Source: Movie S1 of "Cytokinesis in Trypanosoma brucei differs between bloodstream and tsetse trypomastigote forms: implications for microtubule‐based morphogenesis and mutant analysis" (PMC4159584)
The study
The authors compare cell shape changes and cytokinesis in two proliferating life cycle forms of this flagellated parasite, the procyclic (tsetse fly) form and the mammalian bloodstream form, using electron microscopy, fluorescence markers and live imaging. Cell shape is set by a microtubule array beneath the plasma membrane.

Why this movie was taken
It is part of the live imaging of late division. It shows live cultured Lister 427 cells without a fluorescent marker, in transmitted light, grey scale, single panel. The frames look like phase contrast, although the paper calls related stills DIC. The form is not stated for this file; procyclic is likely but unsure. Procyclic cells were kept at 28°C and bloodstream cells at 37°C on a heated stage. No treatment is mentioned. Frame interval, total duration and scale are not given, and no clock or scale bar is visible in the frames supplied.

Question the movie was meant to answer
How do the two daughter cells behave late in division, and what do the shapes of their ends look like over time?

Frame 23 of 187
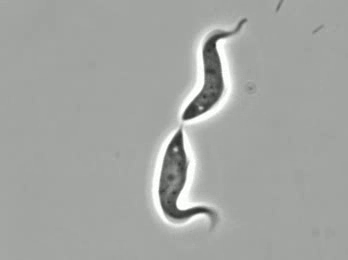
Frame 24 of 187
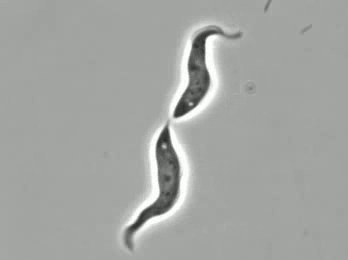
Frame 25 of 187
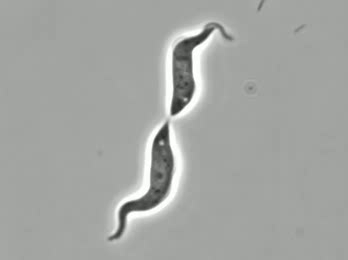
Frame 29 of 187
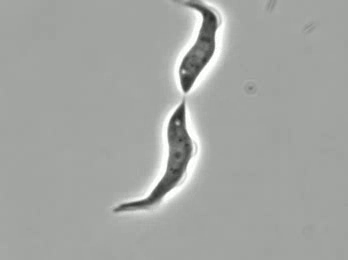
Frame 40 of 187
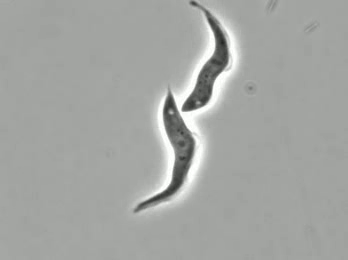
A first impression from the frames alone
The link gives way after the gap closes, not while it is visibly stretched. Seen: through frame 29 the tips stay about one thread-length apart while both bodies bend. By frame 32 the gap has almost closed. By frame 38 the upper tip lies beside the lower cell's flank and the lower point stands free. Established: late separation in T. brucei is often thought to be helped by opposing flagellar motility. Inference: the membrane or cytoskeletal cut may be a local event completed while the link is slack, or already completed and hidden, with motility only sliding the ends apart. The closing could itself be bridge shortening, recoil, or the lower cell moving posterior-first into its sister.

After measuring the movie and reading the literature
Dividing trypanosomes close their gap before parting
In the one filmed pair of dividing trypanosomes that could be scored, the two tail ends stayed a nearly fixed distance apart on a thin link for 29 frames, came together over about five frames and only then were seen side by side, with most of the spike that had formed the link still on the pointed daughter.

First, what could not be tested: whether the link was open or cut, whether it was under tension, and whether other pairs behave alike. There is one scorable separation (1 of 1 pair), no membrane marker and no frame interval. One companion movie shows no release and the other is sampled too coarsely.

The two daughters are joined tail to tail by a thin tapered thread. For 29 frames the bodies bend hard, yet the tips keep a separation of 13.9 px (SD 1.2), even in 3 of 3 sharply bent frames. The link is mechanically real and survives its largest extension, 16.6 px at frame 21.

Over frames 30-34 the separation falls at every step, 10.8 to 5.0 px, the last being the optical floor for adjacent cells. Frame 30 is still within the earlier range; frames 31-34 are outside it. Between frames 34 and 35 the upper, rounded tip passes to the side of the lower cell and the lower spike stands free. The lower tip does not foreshorten and sharpness does not change, so tilt or focus is a poor explanation. The first reader's observation is confirmed.

The spike's brightness profile, measured outward from a fixed organelle, is roughly the same before the gap closes and after the cells part, though somewhat darker at its outer end afterwards, and 4-8 px of the link next to the upper tip was not resolved. Most of the bridge therefore stayed on the pointed daughter, with the break somewhere in the distal part.

Evidence against an unloaded release: the pair was in one of its most extended poses in frames 26-29, just before closing, and poses change greatly between many frames, so a brief tug could be missed. The halo test for tips already overlapping in frame 34 is weak. Cause and mechanism are therefore open.

The source paper says that abscission occurs in this movie, with rounded and pointed ends before and after, and suggests the bridge moves to the end of the other cell before release (Figs. 1, 5, 7). It does not describe the closing gap. Earlier work, as summarised in PMC1579245, shows that paralysed procyclic cells stay joined and agitation frees them. Spastin depletion blocks abscission in bloodstream cells. In HeLa cells, loss of bridge tension and movement of daughters towards each other precede abscission, the nearest parallel.

This is a sound single-pair description with a plausible, unproven mechanism. Fast imaging of many pairs with membrane and tubulin markers would decide it; release mostly at maximal tip distance would refute it.

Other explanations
(1) Brief tensile snap between frames 34 and 35, or just before 30 after the extended pose of frames 26-29. For: undersampled motion, extended pose, and motility forces known to matter in procyclic cells. Against: falling gap and a roughly unchanged spike, though a clean distal snap need not alter the spike. 0.2.
(2) Active shortening or retraction of the bridge draws the tips together, then cutting. For: tip distance falls steadily with an unmoved lower tip. Against: the spike has its earlier visible length from frame 35-36 on; loss of the thin distal 4-8 px is not excluded. 0.15.
(3) Cell tilt or overlap in depth mimics closing. For: two-dimensional phase contrast. Against: lower organelle-to-tip length about constant, sharpness flat, and the cells end side by side. 0.05 for the whole effect; a small contribution is possible.
(4) Cytoplasm already cut before frame 29, with a residual tether or adhesion. For: continuity is never tested. Neutral: a near-constant gap through strong bending in frames 1-29 needs some mechanical link but not a cytoplasmic one. 0.15.
(5) Segmentation or halo artefact. Against: the change is visible by eye and spans several px above the 5 px floor. 0.02.
These overlap, so they need not sum to one.

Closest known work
Nearest in organism: PMC4159584 (opened, source): same movie, abscission and the same pointed/rounded ends; lacks the timing and geometry of release. Left as new: the frame-by-frame gap closing in one pair, and the measured spike before and after.
Nearest in kind: PMC9730121 (opened, passages): in HeLa cells bridge tension inhibits abscission, and daughters stop separating and move towards each other 10-15 min before the cut (reporting Lafaurie-Janvore 2013). Same order, approach then cut; different organism and machinery, with force and laser evidence that we lack.
PMC1579245 (opened, passages): reports from earlier work that paralysed procyclic mutants stay joined at extreme posterior tips, that wild-type daughters rotate against each other, and that agitation rescues the mutants. It does not describe gap geometry at release.
PMC3261199 (opened, passages): spastin depletion in bloodstream cells blocks abscission, consistent with an enzymatic local cut; no release mechanics.
PMC6771564 (opened, passages): confirms pointed old-flagellum and rounder new-flagellum daughters and compares such features to bud and birth scars; no live release in the passages read.

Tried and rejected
A stricter threshold (100) broke cells into pieces in many frames; only in intact frames does it agree (about 15-16 px before in frames 5, 16, 24, 29; 12.6, 12.1, 8.2, 7.8, 7.1 in frames 30-34). The upper cell's bright-spot track jumped to other features and was not used. A first ridge trace strayed into halo or cell body in some frames; an axis-guided trace replaced it, and its readings in frames 32-34 are contaminated by the upper cell. Lasting bridge retraction was dropped as main reading because the visible spike is about the same length afterwards. The halo test for a spike behind the upper tip in frame 34 was weak. S2 and S3 could not test release. Searches for the original paralysed-flagellum paper did not return it, so it is cited only through PMC1579245.

